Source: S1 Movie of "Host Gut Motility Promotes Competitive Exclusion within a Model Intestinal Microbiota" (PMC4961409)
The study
The authors raise zebrafish larvae germ-free, colonise them with one or two bacterial species native to the zebrafish gut (Vibrio ZWU0020 and Aeromonas ZOR0001), and use light sheet fluorescence microscopy and gut plating to follow the bacterial populations inside the living intestine.

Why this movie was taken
It is part of the basic description of one species on its own. It shows the intestinal midgut of a live 6 days post-fertilization larva inoculated at 4 days with Vibrio only, whose cells constitutively express superfolder GFP from the chromosome. Single greyscale panel, one fluorescence channel, one optical plane (not a projection); brighter means more fluorescence. The paper notes that intestinal mucus is autofluorescent, so not all signal need be bacterial. The gut wall carries no marker. Larvae are normally anaesthetised and held in agar for imaging. The printed clock runs from 0.00 to 5.94 s over 200 frames, about 0.03 s apart. Scale bar 50 µm. The anterior-posterior direction is not stated for this movie.

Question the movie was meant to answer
How are Vibrio cells arranged within the gut, and how do they behave over a few seconds?

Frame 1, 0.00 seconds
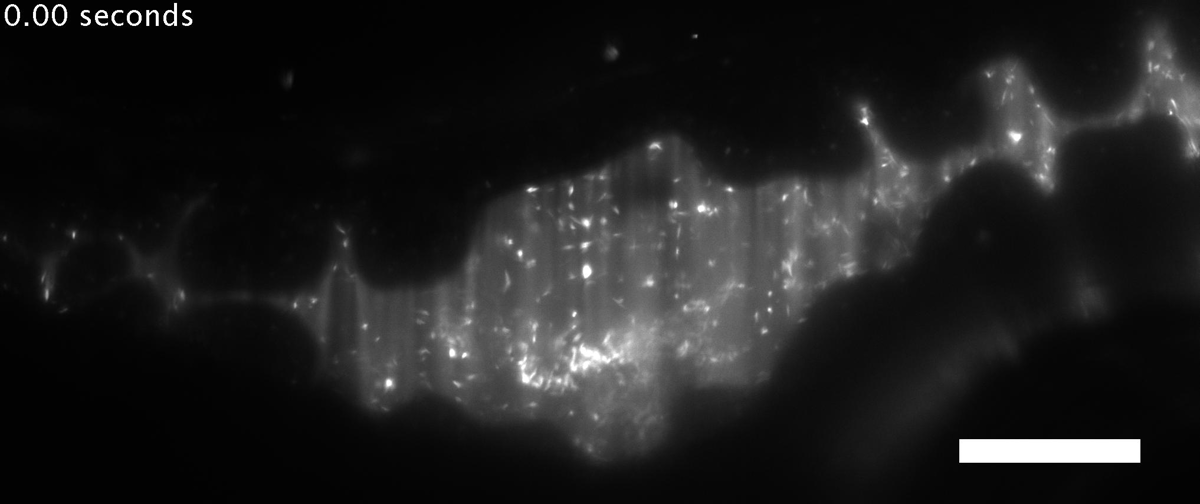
The midgut of this larva is a folded epithelial tube whose lumen holds mucus, fluid and, after two days of colonisation, a single bacterial species. The gut wall is unlabelled, so the dark bulges pressing in from both sides are probably epithelial folds, and the glow between them marks the lumen. In zebrafish larvae generally, gut muscle mixes and propels the contents, so a resident microbe must hold on, form masses too large to flush out, or swim. Many Vibrio species swim with a polar flagellum, and the next six seconds, sampled about every 0.03 s, should separate self-propelled cells from ones carried by flow or wall movement.

Vibrio is now established as a mostly dispersed population: separate short rods, a few micrometres long and pointing in many directions, occupy the open chamber from wall to wall, and others sit in the narrow clefts between folds. A denser group lies toward one wall of the chamber, where crowded cells, an aggregate or trapping mucus are all possible. The diffuse haze probably combines out-of-focus Vibrio with mucus autofluorescence; the straight parallel stripes are likely light-sheet shadows, not tissue. One still frame cannot show which cells are swimming.

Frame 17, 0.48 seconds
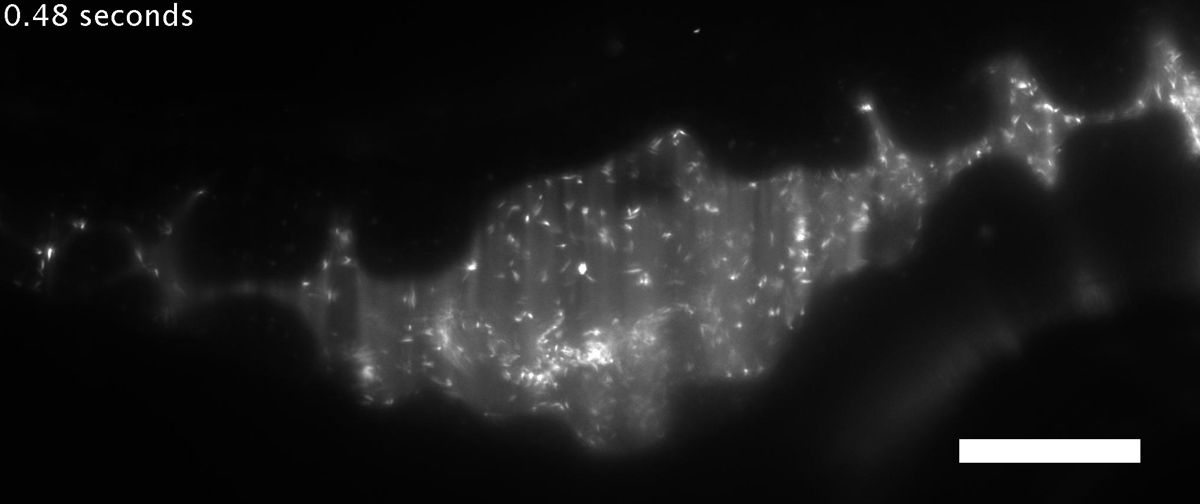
Free Vibrio cells are probably swimming, because they reshuffle within tenths of a second while their surroundings shift only slowly and together. Rods across the open chamber and in the clefts change position and orientation between samples in many directions. The gut wall, the dense group and two bright bodies in the middle of the chamber meanwhile slide just 2-3 µm, roughly in common, so this looks like a small movement of the whole tissue. Bulk flow would carry rods and bodies alike, and Brownian motion is too slow to move micrometre-sized rods this far. Cells also enter and leave the thin optical plane, so many cannot be matched.

The dense group keeps its shape throughout, although the rods at its edge rearrange, and a second dense patch gathers beside the passage at one end of the chamber by about 0.2 s. Both are probably slower or retained subpopulations, perhaps held by mucus or cell contacts.

One rod beyond the visible lumen edge travels about 10 µm in 0.15 s, near 70 µm/s. That is plausible for a sodium-driven polar flagellum in other vibrios, but its compartment is unclear and fluid could be carrying it.

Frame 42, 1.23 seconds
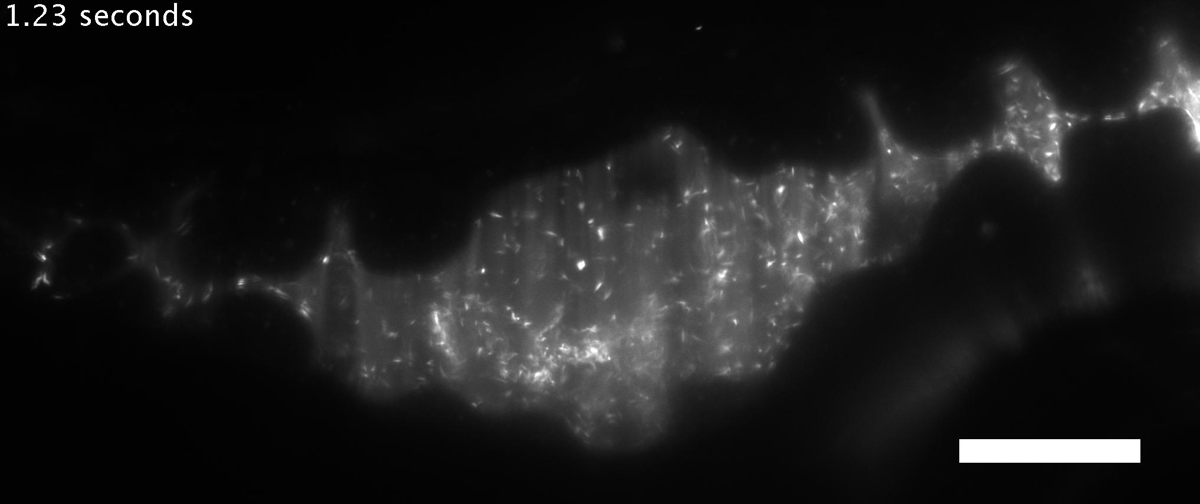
Vibrio keeps remixing as mostly individual cells, and narrow spaces between epithelial folds do not exclude them. The gut wall settles by about 0.75 s, which makes self-propulsion easier to recognise: the few rods that can be followed for 0.15 s or more run at roughly 20-45 µm/s in differing directions, past a bright mid-chamber body that stays in place. In the thin cleft beyond the main chamber, rods occupy the tip, appear along its length, then are absent from the tip at the end, while the cleft itself stays open. Rods also come and go in the constrictions on both sides of the chamber, so swimming probably lets cells explore these spaces, although none can be followed all the way through and some may simply leave the optical plane.

A loose group in a pocket at one end of the chamber thins out within about 0.3 s, so local crowding can be brief. The dense group near the wall does persist, alongside a thin oblique strand that could be mucus or elongated or linked cells, and so does the second patch beside the passage, favouring some form of retention.

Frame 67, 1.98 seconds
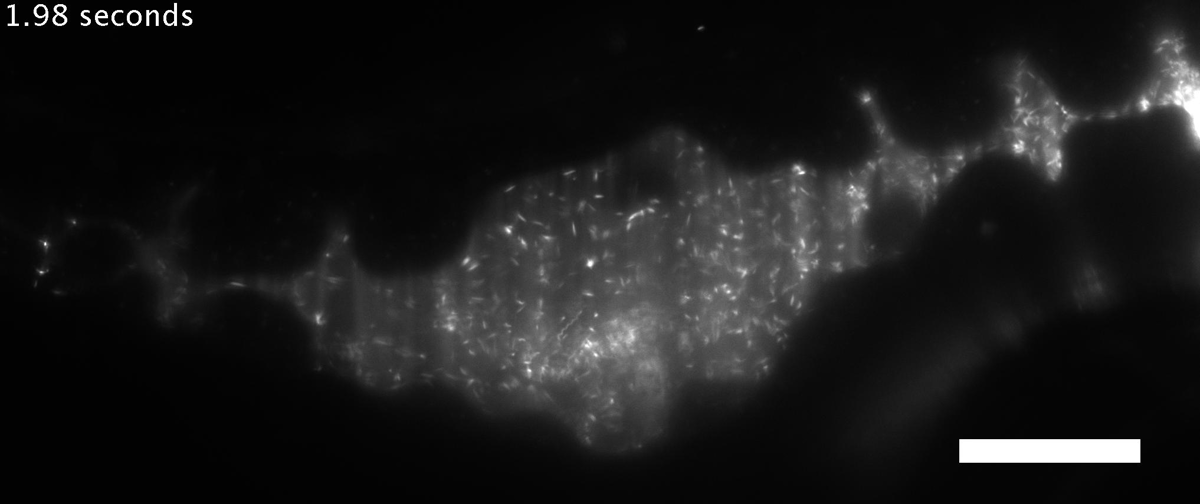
The lumen contents begin to drift away from the passage at one end of the chamber while free Vibrio cells keep remixing. The drift starts at about 1.4 s and reaches 10-16 µm/s by the end in the part of the chamber nearest that passage. The dense group near the wall moves about 5 µm along the chamber and its trailing side thins out, and the oblique strand moves the same way. The persistent central body, higher in the chamber, moves only about 2 µm. The dense group is therefore not fixed to the wall. The second patch beside the passage fades away from about 1.7 s.

Gut muscle is a likely driver, because the passage itself starts to narrow at about 1.7-1.8 s, by 2-4 µm so far, while the rest of the epithelial outline hardly changes. Exchange of cells or a small change of optical plane could account for part of the shift.

Many rods that can be followed now share this drift, but others still move and point in other directions, so swimming remains the better reading for those. Vibrio reoccupies the cleft tip that had emptied, while rods become sparser in the constriction at the opposite end, showing that local occupancy turns over within a second.

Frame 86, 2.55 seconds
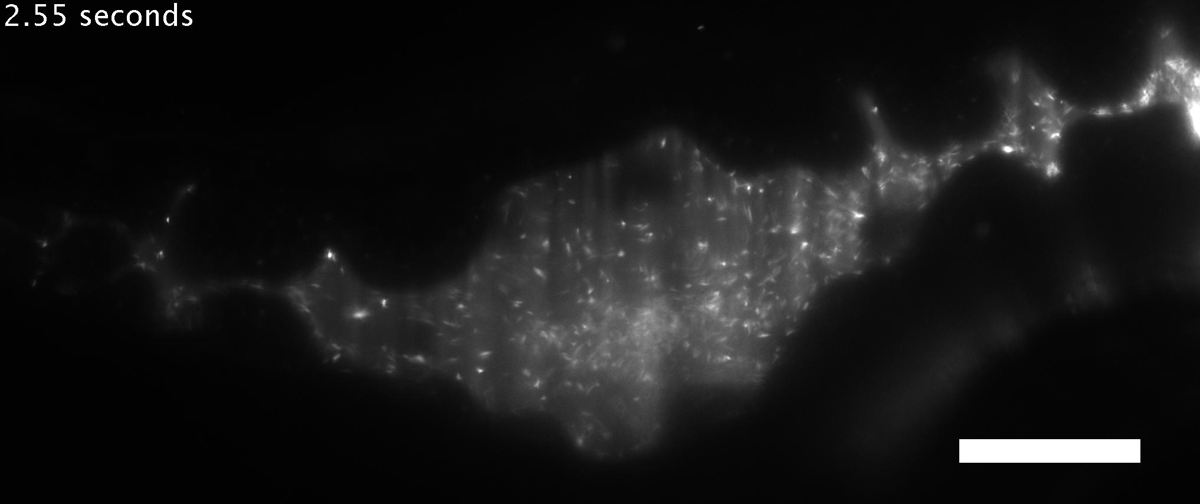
The gut now moves its contents on a larger scale. The passage leading out of one end of the chamber narrows by roughly 7 µm, with its opposing folds closing in steadily and the cleft at its far end shortening by more than 10 µm, while the folds at the other end hardly change. This is probably a local contraction of gut muscle, although tissue tilting through the optical plane could also reshape the outline.

The lumen contents stream away from the narrowing passage at about 20 µm/s. The oblique strand slides that way, roughly 5 µm by 2.28 s, then fades and is gone by 2.46 s. The dense Vibrio group shifts the same way, losing its compact texture and ending as a broader haze with separate rods, and the patch beside the passage is no longer recognisable. Displaced fluid or mucus would explain the shared direction; the strand probably left the plane, so its breakup is not shown. Any retention is therefore loose.

Free rods still point in many directions, but most of those that can be followed now travel with this flow. Swimming probably continues on top of it, though it is harder to separate here.

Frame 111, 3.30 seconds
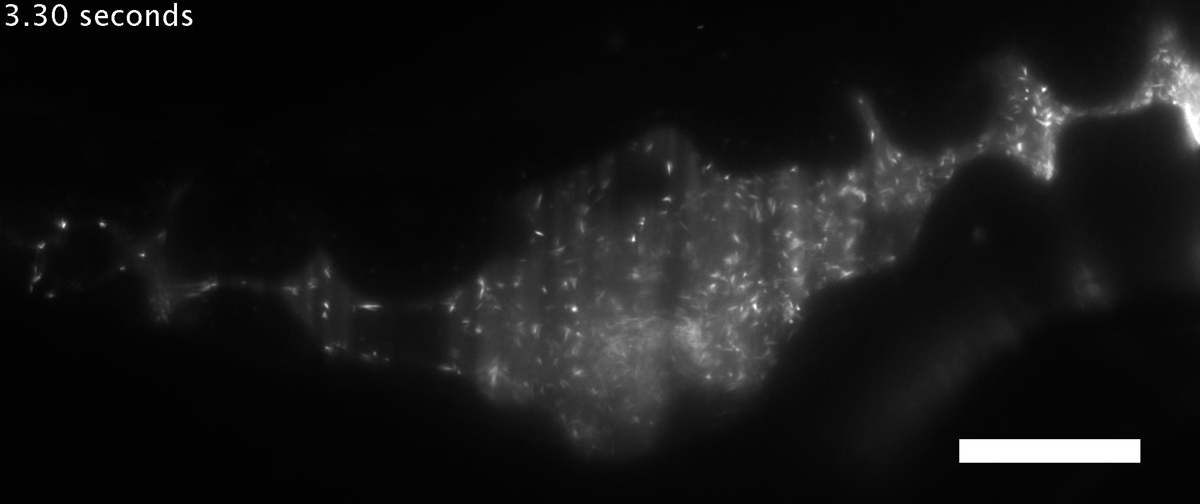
The gut wall is probably squeezing the narrowing passage out of the imaged lumen. Its upper fold advances another 4 to 5 µm, but the bigger change is that the passage interior keeps darkening, to about half its starting brightness, leaving Vibrio mainly in two thin seams along its margins. Tissue bulging in from above or below the plane would do this, so the closure is probably three-dimensional. Local contraction remains likely, although tilting tissue could look similar. The cleft beyond also fades from view, while the folds at the opposite end barely move.

The dense Vibrio group drifts further from the passage at first, consistent with displaced luminal contents, but this flow slows and is nearly over by about 3.0 s. Rods within the upper seam lie parallel to it, as expected for cells confined or carried there. In the open chamber rods point and reshuffle in mixed directions again as the flow dies away. One compact bright body holds nearly still from 3.06 s, so the rods moving around it are probably swimming. A small star-shaped clump of cells also becomes visible by about 3.1 s near the lower wall at the passage mouth.

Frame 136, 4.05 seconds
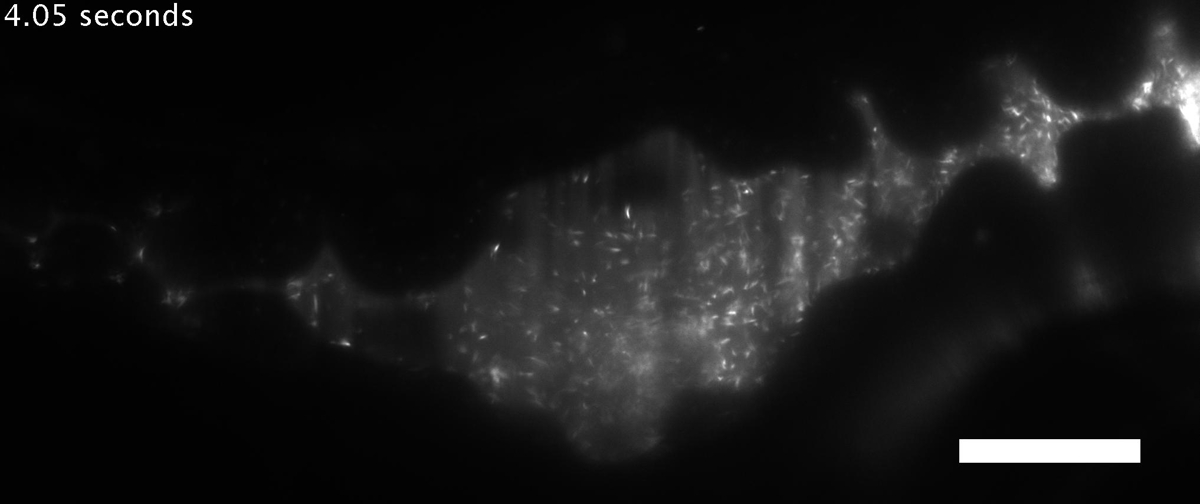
The squeeze near the narrowed passage seems to have reached a plateau: Vibrio keeps moving while the displacement of the lumen contents largely stops. The passage stays mostly dark and the folds flanking it advance little further, with only a slight shift of the small constriction beyond it, by roughly 2 µm toward the chamber. A held contraction would fit, as would tissue resting in a tilted position.

The dense Vibrio group no longer drifts, supporting fluid or mucus movement rather than its own migration as the cause of the earlier shift. It remains a diffuse haze brighter than its surroundings until about 3.9 s and only then starts to fade. Rods also thin out somewhat at the chamber end next to the passage but remain plentiful toward the other end.

Free rods still change places and orientation between samples, and those that can be followed head in all directions at about 20-50 µm/s. The compact bright body stays put until about 3.9 s before fading from the plane, and the star-shaped clump at the passage mouth also keeps its place. Moving rods beside still bodies strengthen the case for swimming and show that a few cells are held or inactive.

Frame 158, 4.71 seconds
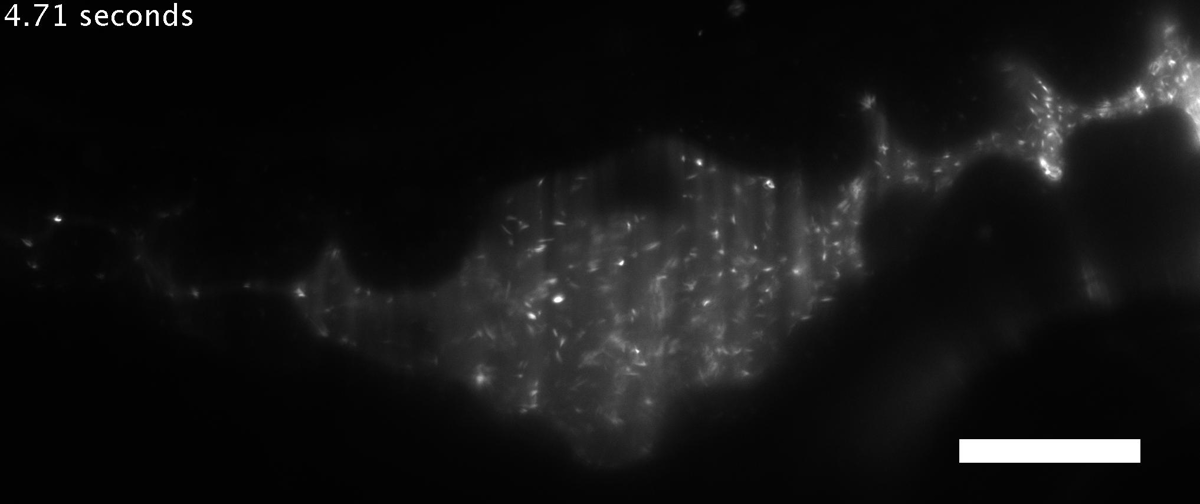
The gut movement now shows at the opposite end of the chamber, while the passage squeezed earlier seems to reopen, and the lumen contents reverse direction. At the opposite end a rounded fold, at first bordered by haze and rods on both sides, gradually takes over the space: the rods along its far margin vanish by about 4.5 s, leaving a sharp edge facing the chamber. The luminal pocket beyond narrows from roughly 18 to 10 µm, while faint haze returns to the earlier passage. Gut muscle relaxing at one end and contracting at the other would fit, but so would tissue rocking through the optical plane.

From about 4.3 s, rods and bright bodies in the upper chamber nearest the reopening passage drift toward it and toward the lower wall, speeding up to about 30 µm/s. This is opposite to the drift of 1.5-3 s along the chamber, so displaced fluid is probably being pushed back. The far half of the chamber hardly drifts yet.

The dense Vibrio haze has mostly given way to separate rods, favouring dispersal or turnover over a stable aggregate. Two bright bodies against the chamber's upper wall hold position from 4.50 to 4.71 s, and the clump near the lower wall moves only a few micrometres, perhaps cells held in surface mucus where flow is weak.

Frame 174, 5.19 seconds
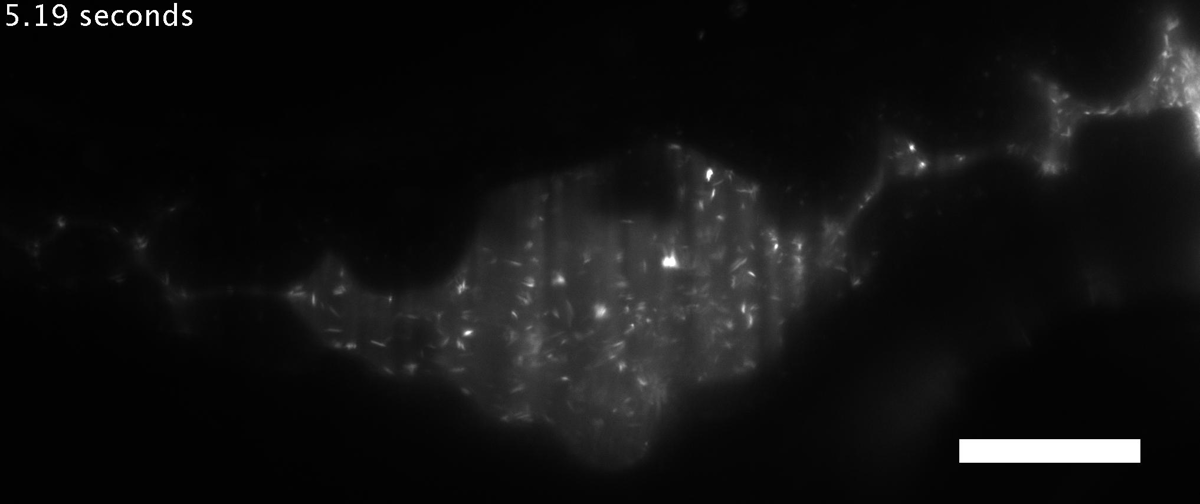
The gut wall now appears to pinch the lumen nearly shut at the end where the fold was advancing, while the passage squeezed earlier refills. Between chamber and neighbouring pocket the lumen narrows gradually from about 7 to 2-3 µm, and the bridge beyond thins to a seam holding a few rods. The pocket's upper cleft fades, so tissue may also be moving through the plane. At the opposite end, distinct rods return to the reopened passage, supporting alternating contraction and relaxation, although tissue rocking remains possible.

Displaced fluid probably streams from the closing end toward the reopened passage, now through most of the chamber. Three compact bright bodies, perhaps small clusters or rods seen end-on, move roughly 10 µm that way and toward the lower wall at about 30-40 µm/s. The clump that had been held near the lower wall comes loose at about 4.8 s and is swept to the passage mouth at roughly 45 µm/s, so its hold was weak. A body against the upper wall holds still from 4.86 s, as expected where mucus or wall drag slows flow. Rods point in mixed directions, but about four in five of those that can be followed travel with the stream, so swimming is now largely masked by it.

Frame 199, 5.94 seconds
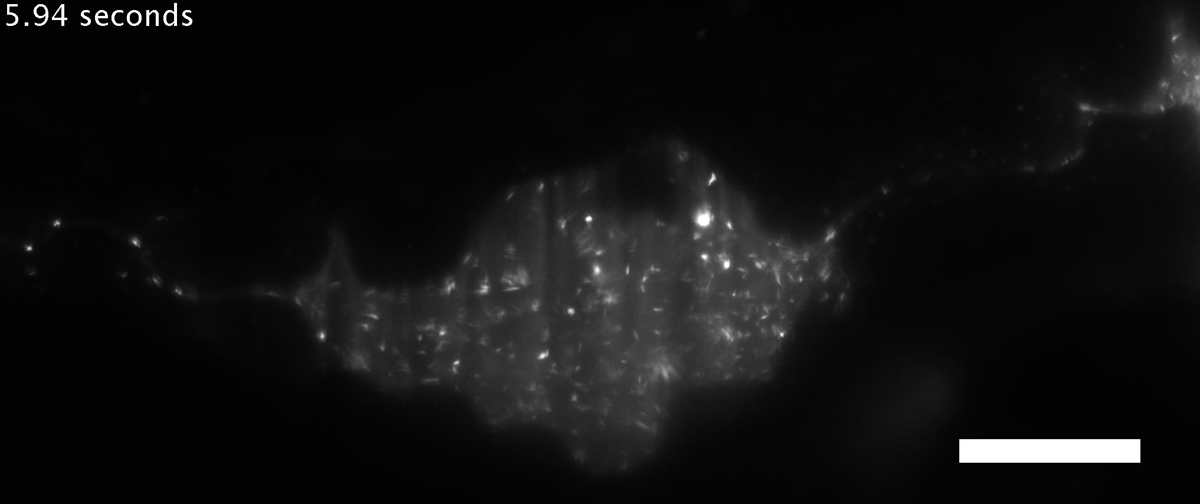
The gut wall now closes the bridge beyond the chamber almost completely, while the opposite end keeps reopening. Its two small luminal pockets flatten by about 5.6 s and its walls meet along a thin seam with scattered Vibrio. At the other end, the side pocket's upper cleft lengthens by roughly 7 µm and rods refill the passage. This supports alternating contraction and relaxation of gut muscle, though rocking tissue remains possible.

The contents keep streaming from the closing end toward the reopening passage, at about 15-20 µm/s. Large bright bodies, probably small clusters or stacked cells, appear in mid-chamber by 5.58 s and are carried that way: the biggest moves about 5 µm by 5.9 s at some 15 µm/s, and a smaller one below it about 9 µm. The body against the upper wall has now held since 4.86 s, and several spots in the far clefts hold from 5.58 s, suggesting attached, trapped or paused cells outside the main stream.

Most rods that can be followed share this drift, although a minority still cross it or move against it. Over six seconds, Vibrio therefore behaves as a dispersed, probably swimming population with a few held cells, stirred back and forth intermittently by its host.

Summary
The larval midgut is a folded tube whose wall intermittently moves a lumen full of Vibrio, mostly separate rods that probably swim. After a small common shift of wall and contents in the first 0.75 s, the tissue is nearly still until about 1.4 s, yet rods change place and direction in the open chamber and in clefts between folds, while two dense groups persist. From about 1.4 s the contents drift away from a passage at one end of the chamber, at up to about 20 µm/s. That passage narrows from about 1.7 s and darkens until about 3.4 s, leaving Vibrio in thin marginal seams; one dense group disappears and the other loosens into haze. After a quiet plateau near 3-4 s, the passage refills, the lumen at the other end closes to a thin seam by 5.94 s, and from about 4.3 s the contents stream back toward the reopened passage. Alternating muscle contraction and relaxation would explain this to-and-fro flow, but tissue shifting through the single plane could contribute. Most rods that can be followed travel with the flow while it lasts; a few bright bodies near the walls stay still.

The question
The movie answers partly. The arrangement is clear in this plane: Vibrio lives mainly as dispersed single rods across the lumen and in narrow clefts (0.00, 1.23 and 3.30 s), with looser dense groups that do not last (one gone by about 2.2 s, the other by about 4.5 s) and a few compact bodies, possibly clusters (5.94 s). Over seconds, rods rearrange quickly. The best evidence for swimming is the quiet periods, about 0.75-1.4 s and 3.1-4.0 s, when wall and reference bodies hardly move but rods that can be followed run at roughly 20-50 µm/s in differing directions. In the paper's matching movie of Aeromonas, taken at the same frame interval, the fluorescent pattern barely changes over such times. The later flow periods are weaker evidence. Swimming remains an inference here, because few cells can be followed and many leave the plane, but later work describes this strain as planktonic, swimming cells in the lumen and intestinal folds [PMC7112236]. What holds some cells, and the fraction swimming, are not resolved.

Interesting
1. A few bright bodies stay still, one against the chamber wall from 4.86 s although the contents stream past. They could be attached, mucus-trapped or non-motile cells. I am confident of the brief stillness, not the cause. Longer tracking with labelled mucus and a flagellar mutant would test this.

2. One end of the chamber reopens as the other closes, and the contents reverse direction within about two seconds. This could be coordinated gut motility that mixes Vibrio or moves it along. Contractions in Vibrio-colonised larvae recur about twice a minute [PMC11708011], so six seconds is less than one cycle and cannot show a rhythm. I am moderately sure of muscle action, because faint tissue glow outside the lumen also changes by 5.94 s, suggesting displacement partly through the plane. Fast volumetric imaging with a muscle calcium reporter, or larvae lacking enteric neurons, would test it.

3. The dense groups loosen as the lumen contents shift. Flow might disperse weakly held Vibrio, and swimming might then help cells resist expulsion. This movie cannot show that, since the groups may have left the plane. In later work, mutants of this strain without motility or chemotaxis aggregated and were expelled in collapses [PMC7112236], which supports the second idea; imaging in volume during contractions would test the first.

